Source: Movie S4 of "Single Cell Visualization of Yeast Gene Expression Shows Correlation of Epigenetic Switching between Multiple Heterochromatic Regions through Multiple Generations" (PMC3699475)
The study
The authors put fluorescent reporter genes next to silenced (heterochromatic) regions of the budding yeast Saccharomyces cerevisiae and follow single cells and their descendants by time-lapse imaging, to study epigenetic control of gene expression.

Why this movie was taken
It follows a strain (FUY810, no deletion of a histone-modifying enzyme) with three tagged copies of histone H2B (HTB1). ECFP (blue) is inserted at the HML-right region and EYFP (yellow) at the HMR-right region, both on chromosome III; 2x mCherry (red) is at the euchromatic HIS3 locus on chromosome XV, as reference. Overlap of the markers is shown as white. 'PEV' in the label means position effect variegation. Single panel: fluorescence merged with DIC. Cells are in a microfluidic plate, 40x objective, starting from a single cell placed mid-field. Image stacks were taken every 40 min; the printed clock (h:min:s) runs from 0 to about 17 h 24 min. No scale bar in the frames.

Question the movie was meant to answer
What are the expression states of the two border reporters in individual cells over time, and how, if at all, do they relate to each other?

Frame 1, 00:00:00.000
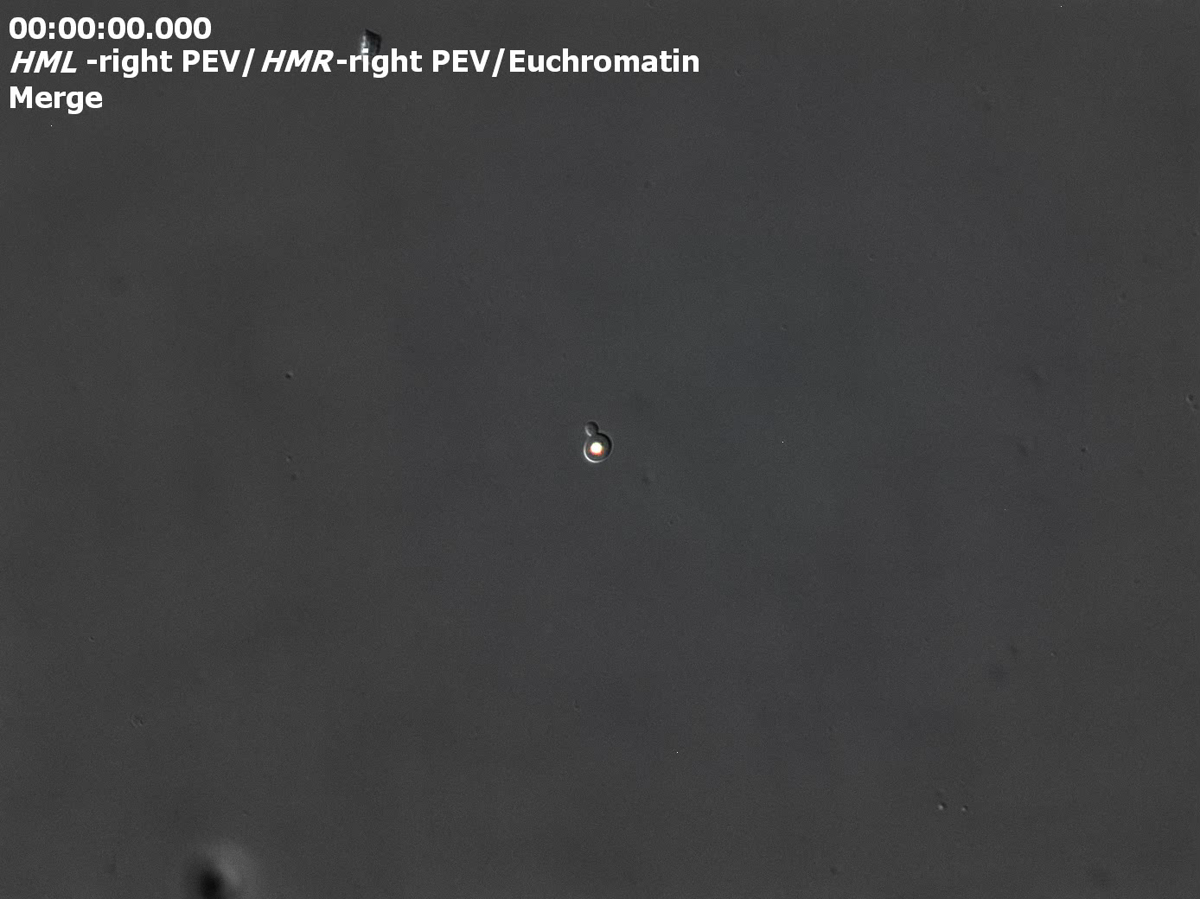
This budding yeast cell carries three tagged copies of histone H2B, so each active copy labels the nucleus. HML and HMR, the silent mating-type loci near opposite ends of chromosome III, are known to be packed by Sir2, Sir3 and Sir4. Silencers recruit these proteins, and Sir2 deacetylates histone tails, creating binding sites for more Sir3/Sir4. Where this spreading fades, a gene can be on in one cell and off in its sister, and either state can persist through divisions. ECFP reports the HML-right border and EYFP the HMR-right border, while mCherry at HIS3 shows what an unsilenced gene does in the same nucleus. If shared Sir supply or nuclear conditions dominate, the two borders should switch together; if local chromatin dominates, they should switch separately. Tagged H2B is probably long-lived, so silencing would appear late, as dilution over divisions.

The founder is already in the cell cycle, with a small bud and one labelled nucleus still in the mother. That nucleus shows the markers overlapping, so both borders have probably been expressed recently, alongside the euchromatic control. The signal is near saturation, so their relative levels cannot be judged, and stored H2B could outlast a recent shutdown.

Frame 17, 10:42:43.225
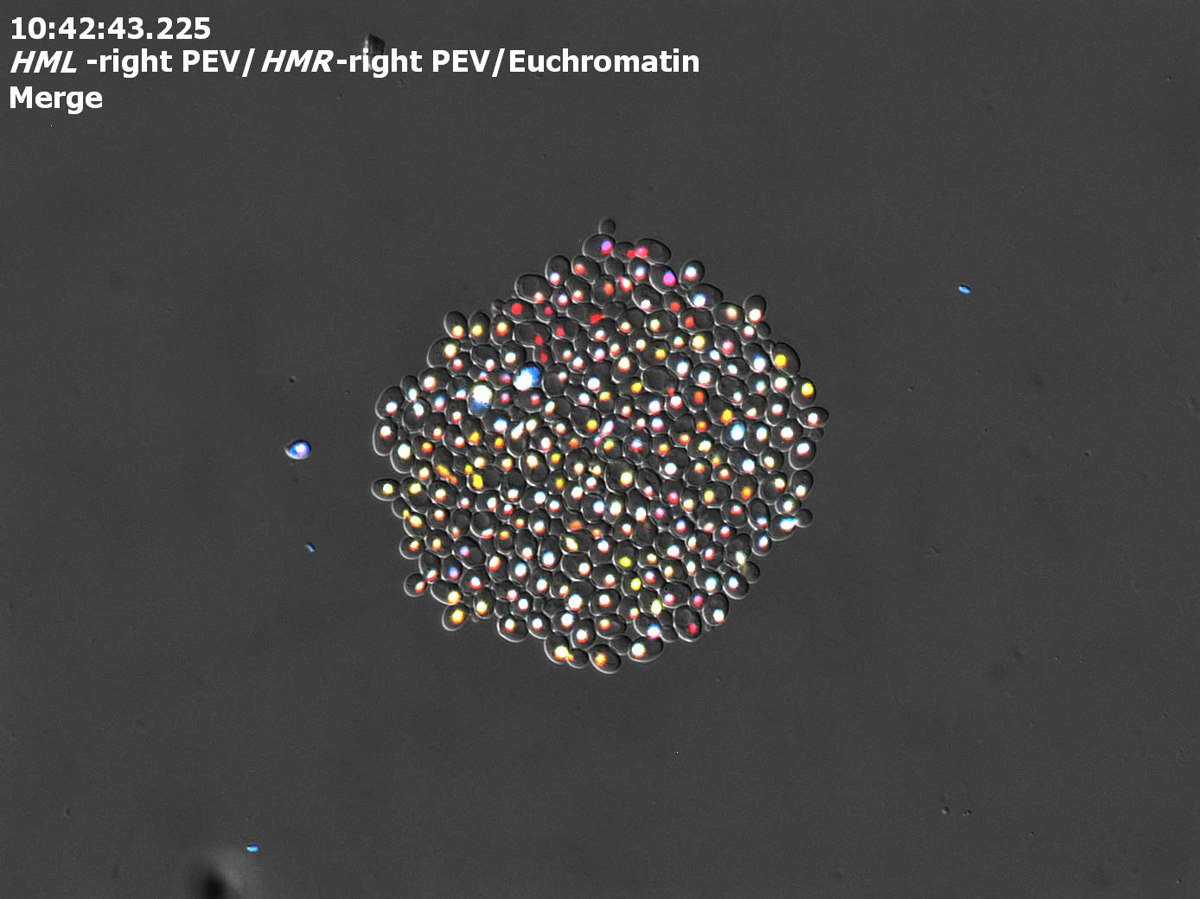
The founder's descendants have split into different silencing states while dividing about every 80 minutes, to about 16 cells by 5 h and a few hundred now. By 5:21 some nuclei carried ECFP and mCherry with reduced EYFP, and by 6:41 two neighbours at the upper margin had almost none of either border reporter. Most nuclei still combine all three markers, but some show EYFP with mCherry (HMR border on, HML low), fewer show ECFP with mCherry (the reverse), and others are mostly mCherry (both low). Because mCherry persists where border reporters fade, a general loss of transcription is unlikely. Each border can be low without the other, as local Sir spreading allows. Yet about 15 nuclei are low in both, where chance pairing predicts two or three, so the borders tend to match. A shared influence such as Sir supply could do this, as could one double-low state inherited by many relatives.

EYFP-low nuclei neighbour each other about five times more often than chance predicts. Neighbours in this monolayer are often relatives, so states are probably inherited over several divisions, with occasional switching. Stored H2B probably delays visible silencing.

One early cell filled with ECFP-channel signal by 2:00, stayed single and now lies outside the colony; two more exceptionally bright cells have stood out within it since about 8 h. They are probably arrested, dying or autofluorescent rather than derepressed.

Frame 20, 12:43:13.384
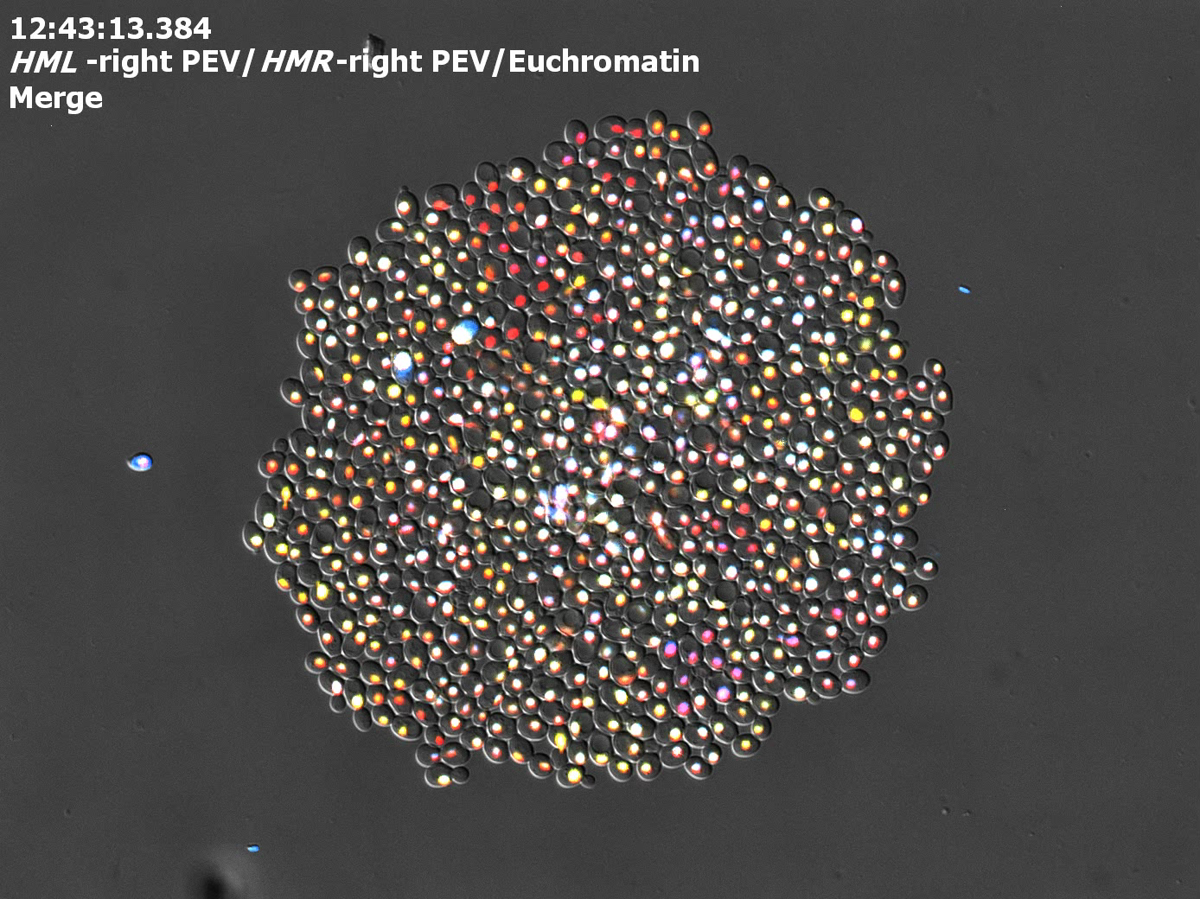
The lineages are passing on their silencing states as they divide. Colony area grows about 2.5-fold in two hours, yet descendants have not blended to one average state: nuclei low in both borders have doubly low neighbours about five times as often as chance predicts. Near the lower margin, a few nuclei with ECFP and mCherry but little EYFP have become a patch of roughly ten. They are probably relatives that kept the HML border active and the HMR border silent, as expected if Sir-bound nucleosomes are shared between sister chromatids and rebuild the same domain. Because EYFP-labelled H2B is diluted at each division, part of the patch may instead reflect an earlier shutdown only now becoming visible. This patch shows the borders can part, but double-low nuclei remain about five times commoner than independent switching predicts, even outside the main double-low group.

The mostly-mCherry group also persists near the upper edge, now mixed with EYFP-containing cells. Some may have reactivated the HMR border, but pushed-in neighbours could look the same.

The two exceptionally bright cells within the colony, and the early one outside it, have not multiplied, supporting arrested or dying cells. A new irregular ECFP-channel clump lies among crowded central cells, which now appear to overlap, so their mixed signals are unreliable there.

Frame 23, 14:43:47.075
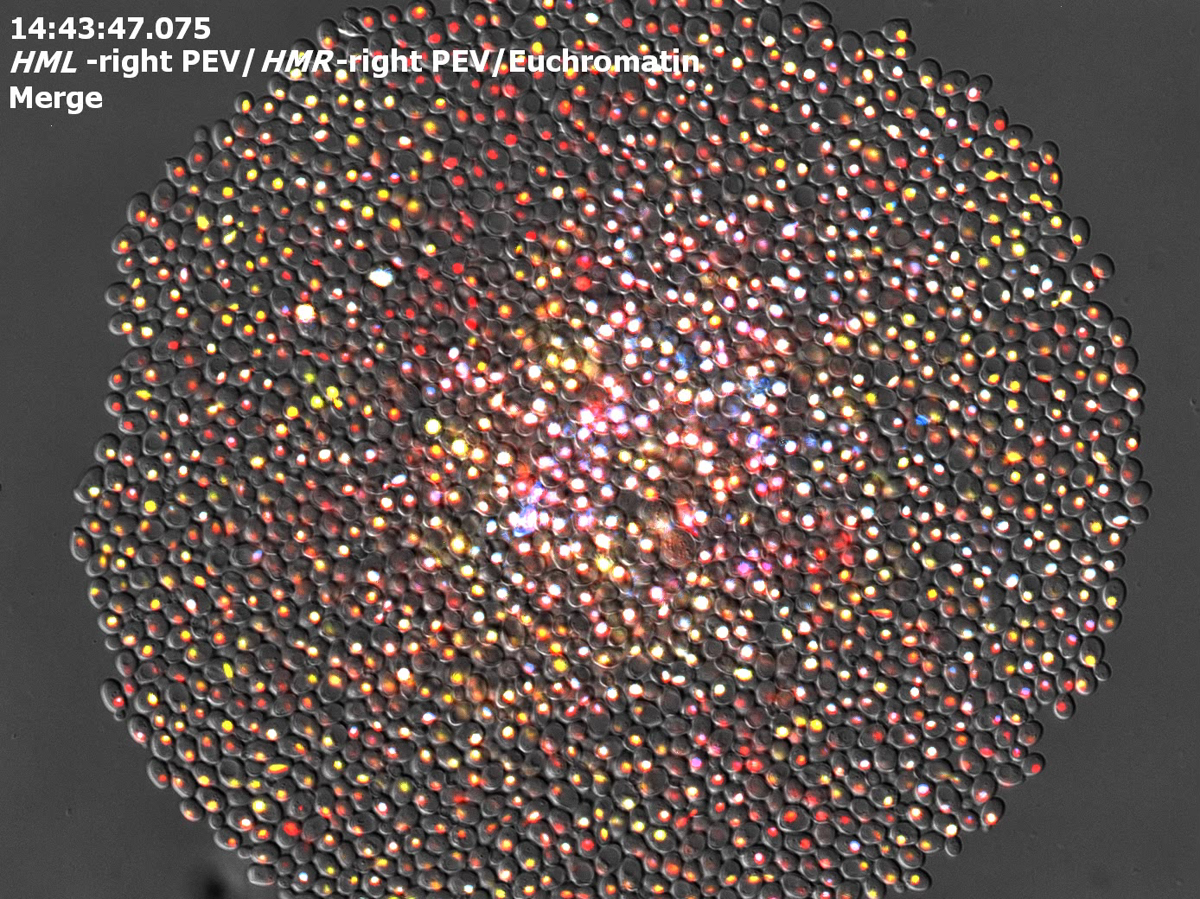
The colony keeps dividing while its silencing states stay different between lineages. Its area grows about 2.3-fold in two hours, a doubling every 100 minutes or so. That underestimates cell number, because growth pressure has probably pushed central cells into a second layer, where blurred nuclei now overlap.

The mostly-mCherry group, with both borders low, has grown into a broader sector extending outward in the upper part of the colony. Its expansion alongside EYFP-positive neighbours supports inheritance of the doubly low state through more than one division. Sir complexes probably re-form on both copied borders, while HIS3 stays active.

Many outer cells now show EYFP with mCherry but little ECFP, but this should not be read as HML silencing spreading. ECFP, and EYFP to a lesser degree, weakened around the whole rim within the last 40 minutes, faster than stable H2B would readily dilute. The two exceptionally bright cells, which do not multiply and so should not dilute their label, also lost roughly a third to a half of their ECFP-channel signal in that step, while their mCherry fell only about a tenth. Focus or channel scaling therefore probably dominates. The ECFP-plus-mCherry patch, clear and larger at 13:23, is now indistinct, and the same shift could have hidden it.

Those two bright cells remain two, carried outward by dividing neighbours.

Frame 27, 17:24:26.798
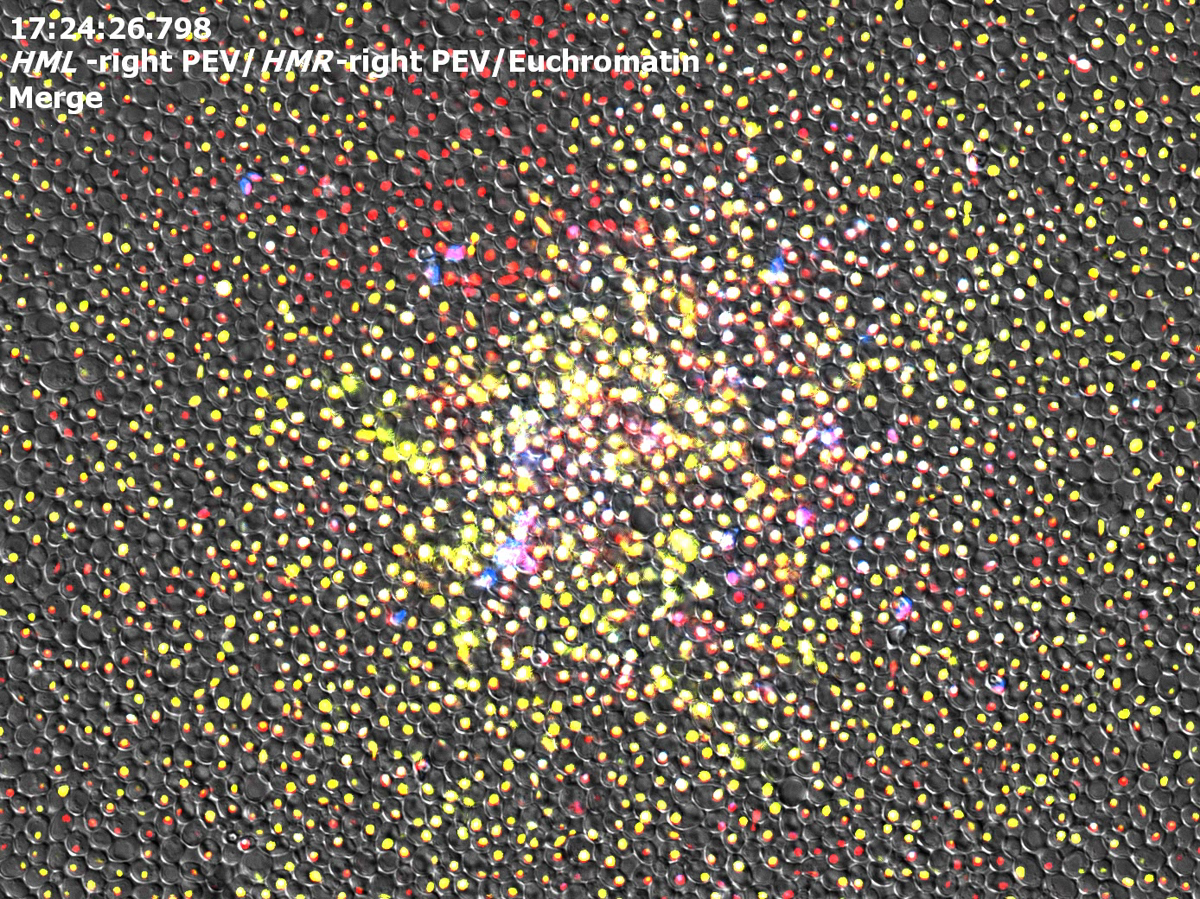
The colony outgrows the field while the double-low lineage keeps its state. The mostly-mCherry sector in the upper part persists as a coherent group: about a third of the nuclei there, some sixty, are low in both borders, against about 7% elsewhere. They lie among EYFP-positive cells that are probably relatives. The sector stays EYFP-low even as EYFP brightens across the rest of the colony, which strengthens the case that both borders are stably silenced here while HIS3 remains active.

That EYFP brightening is mostly abrupt, between about 16:04 and 16:44, when the share of EYFP-low nuclei halves from about 20% to 10% across many lineages at once. New H2B synthesis or sudden HMR derepression would hardly do this so synchronously, so focus or channel scaling probably dominates.

Most peripheral cells carry EYFP and mCherry with little ECFP, whereas many central and right-of-centre cells retain all three. Because the rim has looked ECFP-poor since an abrupt colony-wide fall before 14:43, and stacked central nuclei add their signals, this pattern is weak evidence that HML has been silenced separately from HMR. Only one of the two exceptionally bright cells remains obvious; the central ECFP-channel clump has enlarged, and other irregular patches have appeared, probably dying or autofluorescent cells.

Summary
Sir2, Sir3 and Sir4 are known to spread silent chromatin from HML and HMR, and genes at the fading border can be on or off. Here ECFP-tagged H2B reports the HML border, EYFP-tagged H2B the HMR border, and mCherry-tagged H2B the unsilenced HIS3 locus. The founder (0 h) carried all three in one nucleus. Its descendants divided about every 80 minutes; by 5:21 some nuclei had reduced EYFP, and by 6:41 two neighbours had almost none of either border reporter. By 10:42, triple-positive, EYFP-plus-mCherry, a few ECFP-plus-mCherry, and mostly-mCherry nuclei coexisted. The colony area more than doubled by 12:43 and again by 14:43. Related-looking cells formed groups, including an ECFP-plus-mCherry patch (12:43 to about 14:00) and a mostly-mCherry sector that lasted to 17:24. Local silencing that is inherited but occasionally switches, with some influence common to both borders, probably explains this mosaic. Stable H2B delays visible silencing. The colony-wide ECFP fall by 14:43 and EYFP rise by 16:44 probably reflect focus or channel scaling.

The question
The movie answers this partly. Individual cells show both borders on, either one on alone, or both low, while HIS3 stays active; 10:42 and 12:43 show this best. Either border can be low while the other is high, so the two are not strictly coupled. They are not simply independent either: nuclei low in both are about five times commoner than chance pairing predicts (about 15 against 2.5 at 10:42, 43 against 8.5 at 12:43), also outside the main double-low sector. In a companion strain with two euchromatic reporters, under 1% of nuclei lose one marker while keeping mCherry, so silencing near HML and HMR is the likely source of the low states. Low states cluster among neighbours, and the mostly-mCherry sector lasts to 17:24, suggesting inheritance over several divisions. The association has limits: relatives are not independent samples, and merged, saturated signals hide intermediate levels and may share focus effects. Single-channel lineage traces are needed to see whether both borders switch in the same divisions.

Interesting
First, the mostly-mCherry sector keeps both borders low for at least 6.5 h, and probably descends from the pair seen at 6:41. It could be stable double silencing, or a heritable lesion affecting both chromosome III reporters. I am fairly sure the group persists, but unsure why. Inhibiting Sir2 with nicotinamide should restore both reporters if they are silenced; sequencing would detect a lesion.

Second, the borders tend to match. A limiting Sir supply could link them, or their physical contact: HML and HMR are known to cluster in a Sir-dependent way (PMC2673037). I am fairly sure of the excess of double-low nuclei, but not of its cause. Adding a border reporter on another chromosome, varying Sir3 dosage, and deleting ESC2 or ASF1, which abolishes the clustering with little effect on silencing, would separate these.

Third, one cell filled with ECFP-channel signal by 2:00 and was still single at 14:03, while two more bright cells stayed just two from 10:42 to 14:43. They had probably stopped dividing, through death or arrest; I am moderately sure. A viability dye, plus imaging an unlabelled strain for autofluorescence, would test this.

